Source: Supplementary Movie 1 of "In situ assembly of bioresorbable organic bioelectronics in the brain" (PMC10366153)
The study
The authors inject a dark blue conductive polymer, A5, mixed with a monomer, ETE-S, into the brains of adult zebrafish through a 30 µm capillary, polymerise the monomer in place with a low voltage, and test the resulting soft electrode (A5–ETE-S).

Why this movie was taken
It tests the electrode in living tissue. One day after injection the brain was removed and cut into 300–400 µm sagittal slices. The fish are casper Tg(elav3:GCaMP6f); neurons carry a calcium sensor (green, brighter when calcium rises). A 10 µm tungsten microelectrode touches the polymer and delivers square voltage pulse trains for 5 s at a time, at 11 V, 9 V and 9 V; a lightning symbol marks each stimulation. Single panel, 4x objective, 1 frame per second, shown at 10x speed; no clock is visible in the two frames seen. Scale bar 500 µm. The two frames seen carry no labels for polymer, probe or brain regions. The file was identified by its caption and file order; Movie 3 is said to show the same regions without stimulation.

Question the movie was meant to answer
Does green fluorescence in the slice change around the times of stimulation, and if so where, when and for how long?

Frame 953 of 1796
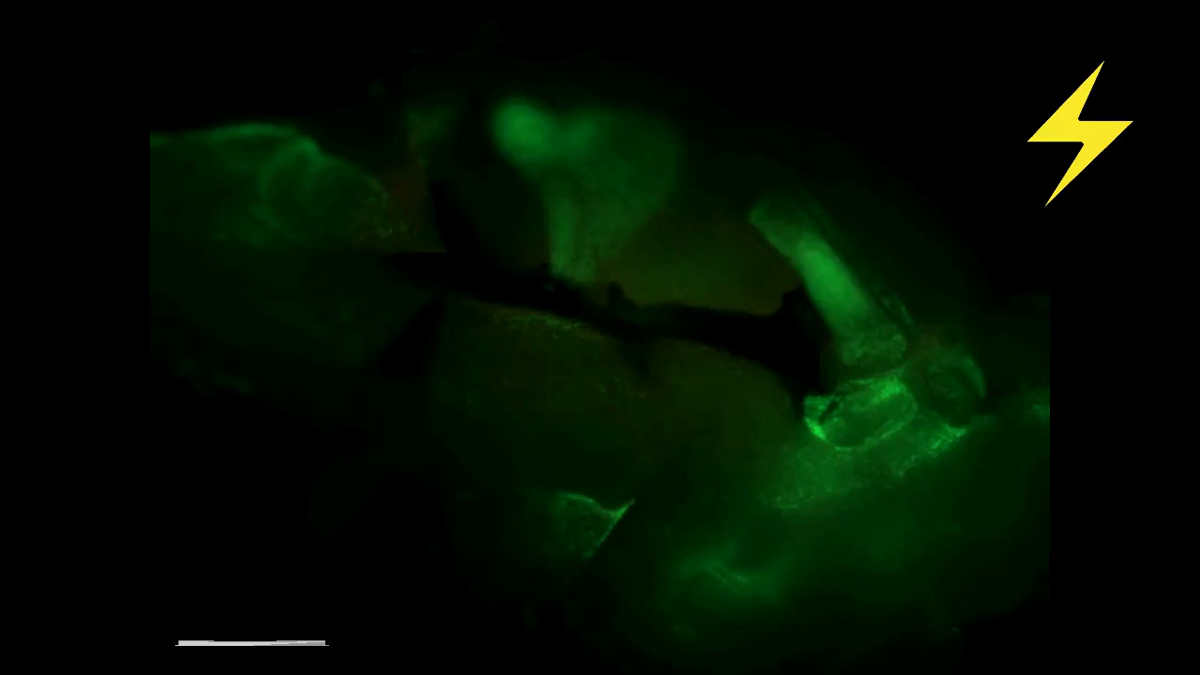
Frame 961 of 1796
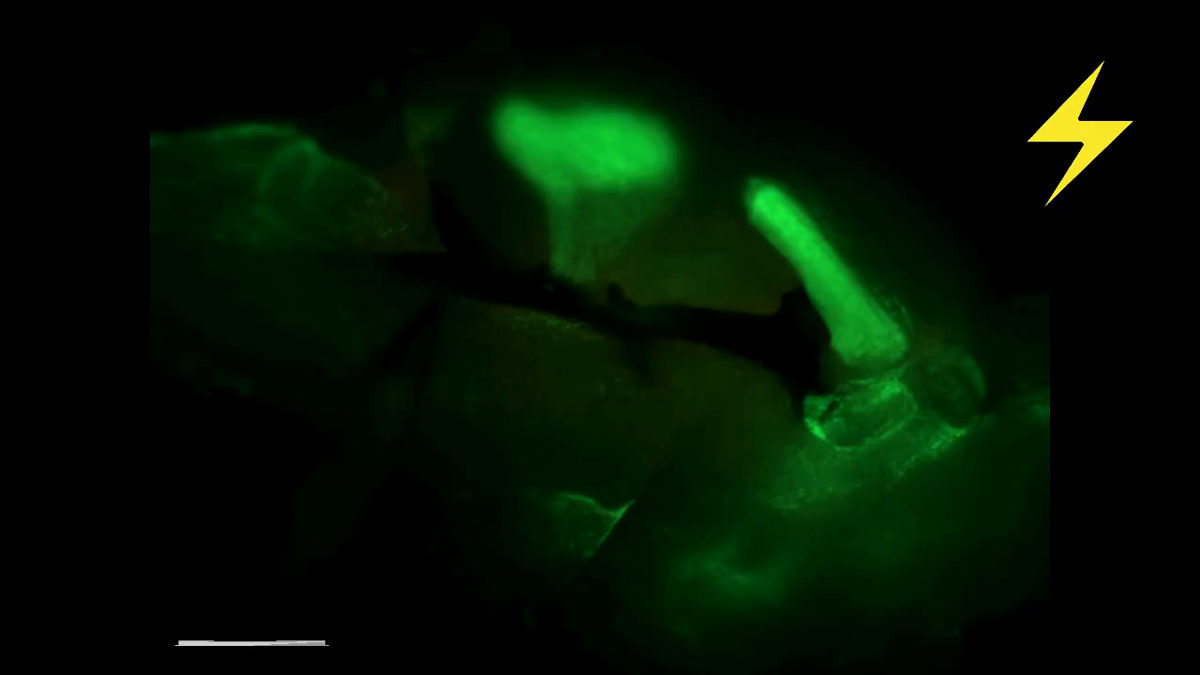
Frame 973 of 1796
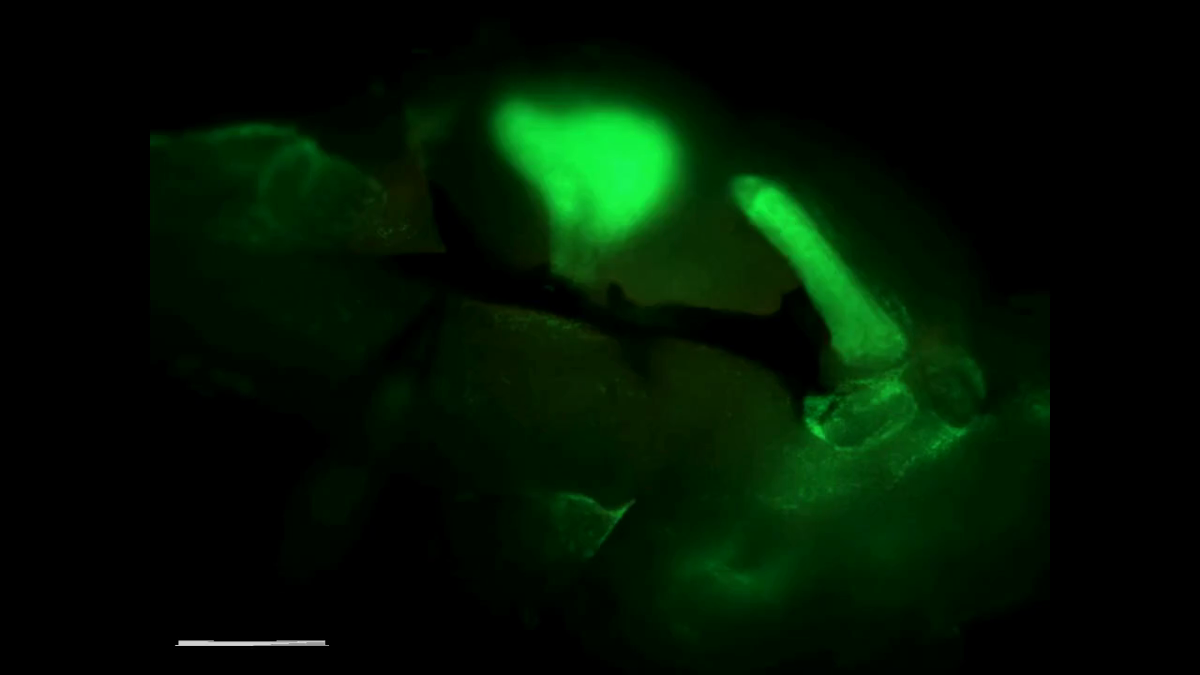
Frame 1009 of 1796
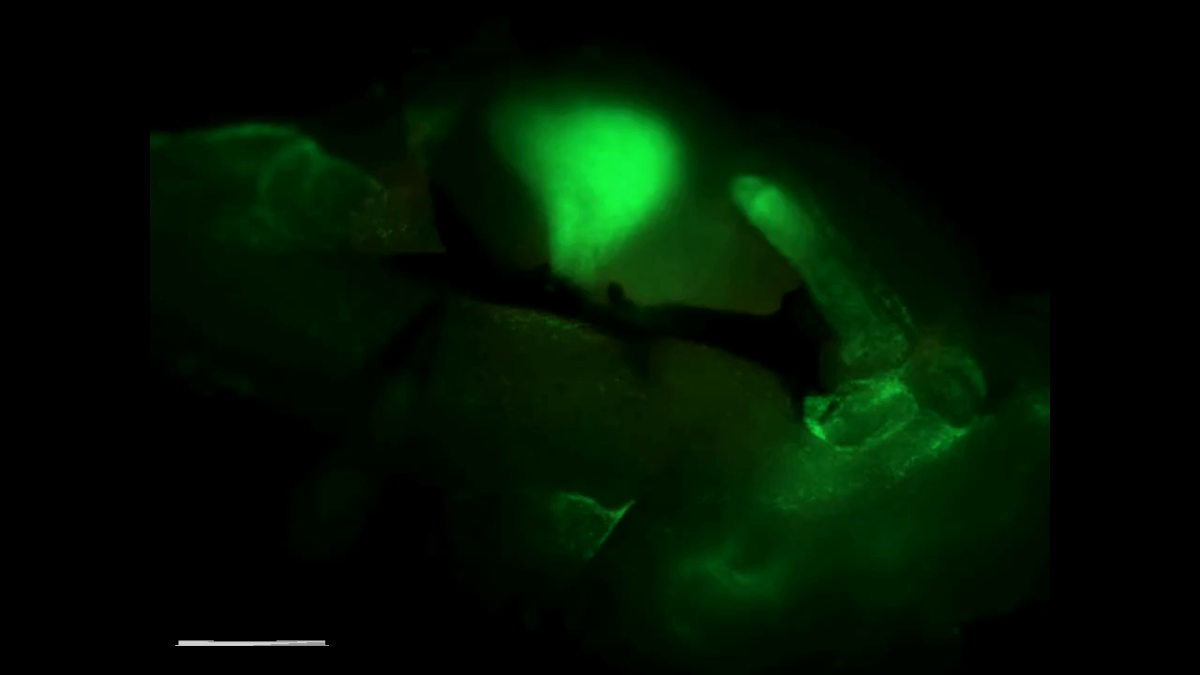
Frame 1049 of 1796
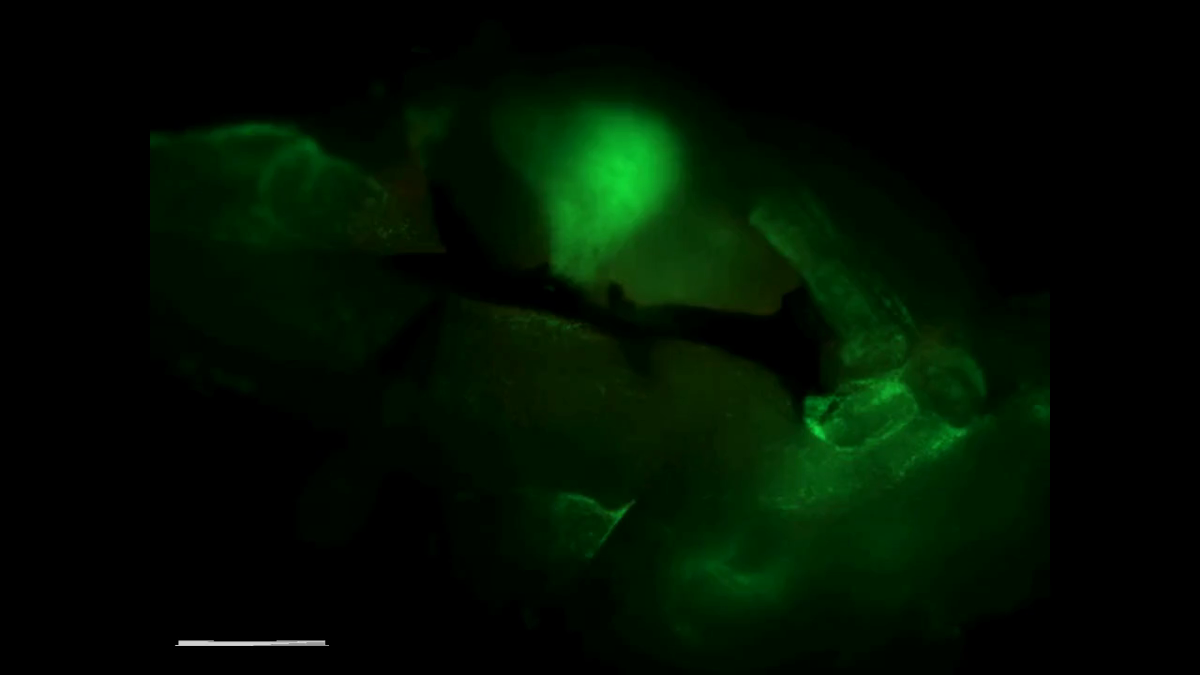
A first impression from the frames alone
The same neurons recruit one another at very different speeds in two trains of the same stated voltage. After the second symbol the upper fan is largely lit by frame 961. After the third, the wave is still near the corner at 1465 and reaches the far side only around 1482-1497. The notes estimate about 14 versus just over 2 mm/min if three file frames make one second. Spreading depolarisation in cortex travels at 2-9 mm/min and seizure-like fronts can be faster (sources in the notes). One tissue may therefore switch between near-synchronous discharge and slow diffusion-driven spread (inference). The second wave, or its shorter rest (about 495 file frames between symbols, against 585 before), may have weakened fast synaptic recruitment while leaving slow ionic recruitment.

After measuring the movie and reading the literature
Same brain patch lights fast, then slowly
In one zebrafish brain slice, two electrical pulse trains at the same set voltage made a calcium signal cross the same patch of cerebellum first in about 3 seconds and then in about 13 seconds; slow crossings recur in two other slices, but the fast ones there look like many places lighting at once.

Cause is untested: no current, potassium, field or drug record accompanies these movies. What can be tested is whether the same territory fills at different speeds.

In Movie 1 it does. The fan is the cerebellum and the bar beside it the torus longitudinalis (Fig 5h). A corner seed lights in every train. After 11 V activity stops 232 um out; after the first 9 V train it crosses 575 um by 5 s; after the second it takes about 15 s. Fitted speeds are 8-14 against 2.3-2.4 mm/min, depending on criterion. Outside the seed both remain ordered fronts, 7-14 against 2.0-2.4. The fast value rests on three or four samples. The torus front kept 7.8 and 7.6 mm/min in these two trains, which excludes playback and display. Seed brightness was similar to 3 s, but was lower in the slow train from then on, 104 against 155 at 7 s, so equal drive is not proven.

The other movies support only half of this. A slow front at 2-3 mm/min appears in one train of each slice, 3 of 3 slices and 3 of 9 trains. The fast cerebellar front does not recur: in Movie 2 two lobes lit together, and in Movie 4 the whole bar lit within about a second. The Movie 2 bar did carry ordered fronts at 12 and then 5 mm/min before failing, so two ordered speeds in one territory occur in 2 of 3 movies. There, however, the cerebellar seed of the slow train was also weaker, which fits falling delivered current.

My reading is that stimulation ignites a seed and the tissue around it can carry a front. Slow fronts outlast the 5 s pulse and are probably self-propagating. Fast crossings finish by about 5 s and may be recruited by pulses still running. Speed near 2 mm/min lies at the low end of spreading depolarisation, where velocity follows susceptibility and later waves may slow; modelling gives slowing in partly recovered tissue. Fatigue or short rest is not a general cause: Movie 4 went slow, then fast, after equal gaps of 181 and 179 s. A switch from synaptic to ionic recruitment is unsupported.

The paper reports slower onset and shrinking extent on restimulation. Fig 5 omits the third train and Fig S4 shows only PTZ stills. Searches of open papers found no such measurement in zebrafish cerebellum. I class it as a new case of a known kind.

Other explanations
1) Driven versus free spread: fast crossings are recruited by ongoing pulses, slow ones run on afterwards. For: fast arrivals 4.8, 5.0, 1.2 s; Movie 2 train 1 is multifocal and Movie 4 train 3 near-synchronous. Against: Movie 1 train 2 is a single ordered front (r 0.98-0.99), and train 3 was already slow (267 um at 4 s) inside the pulse window. Pulse end is uncertain by a few seconds (Fig 5h '0 s after' resembles file frame ~955 by eye). 0.45, overlapping the main reading.
2) Delivered current or contact differed despite equal dial. For: current unrecorded, authors cite large losses; in Movie 2 the bar fell from 12 to 5 mm/min to no response, with a weaker cerebellar seed; in Movie 4 different regions lit in different trains. Against in Movie 1 only: TL speed, TL peak (196 vs 183) and seed to 3 s were similar. 0.35 as main cause in Movie 1; 0.55 in Movie 2.
3) Shorter rest or fatigue after the previous wave (first reader). For: Movies 1 and 2 end slow or failing, lower train 3 peak; the authors report decline. Against: Movie 4 goes slow then fast with equal start-to-start gaps (181 and 179 s); Movie 1 train 1, rested and 11 V, stopped at 232 um. 0.35 as a contributor in Movie 1, 0.2 in general.
4) Artefact of display, threshold, scatter or baseline: <0.05.
5) Glial wave: neuronal sensor argues against; 0.05.

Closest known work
Nearest: PMC5602748 (opened, passages): spreading depolarisation at 2-9 mm/min, velocity correlates with susceptibility, later waves in cats slower and more restricted. Same: successive waves differ in speed. Differs: mammalian cortex, electrical recording. Left as new: an optical example in one territory of zebrafish cerebellum, driven through an injected polymer electrode.
PMC10366153 (source, opened): same movies; slower onset and reduced extent, no front speeds.
PMC3882242 (opened, passages): model of slowing or block in partly recovered tissue; does not by itself predict Movie 4's slow-then-fast order.
PMC5784157 (opened, passages): fast (~0.1 m/s) and slow (~0.01 m/s) waves in one hippocampal slice; far faster than here and simultaneous.
PMC5583756 (opened, passages): zebrafish GCaMP calcium wave after cardiac arrest; whole-brain, terminal.
PMC5993812, PMC6424556 (abstracts only).

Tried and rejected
Global timing change (TL steady in Movie 1; but the bar is not steady in Movie 2). Saturation. Drift or splicing. Threshold choice. Rest as a general rule (Movie 4). Higher voltage spreading farther (11 V train stopped). My earlier claim that Movies 2 and 4 repeat the fast front is withdrawn: checks show multifocal or synchronous lighting. A check returned no output and was rerun as a check. 'Same neurons' cannot be tested: 4x shows territories, not cells.

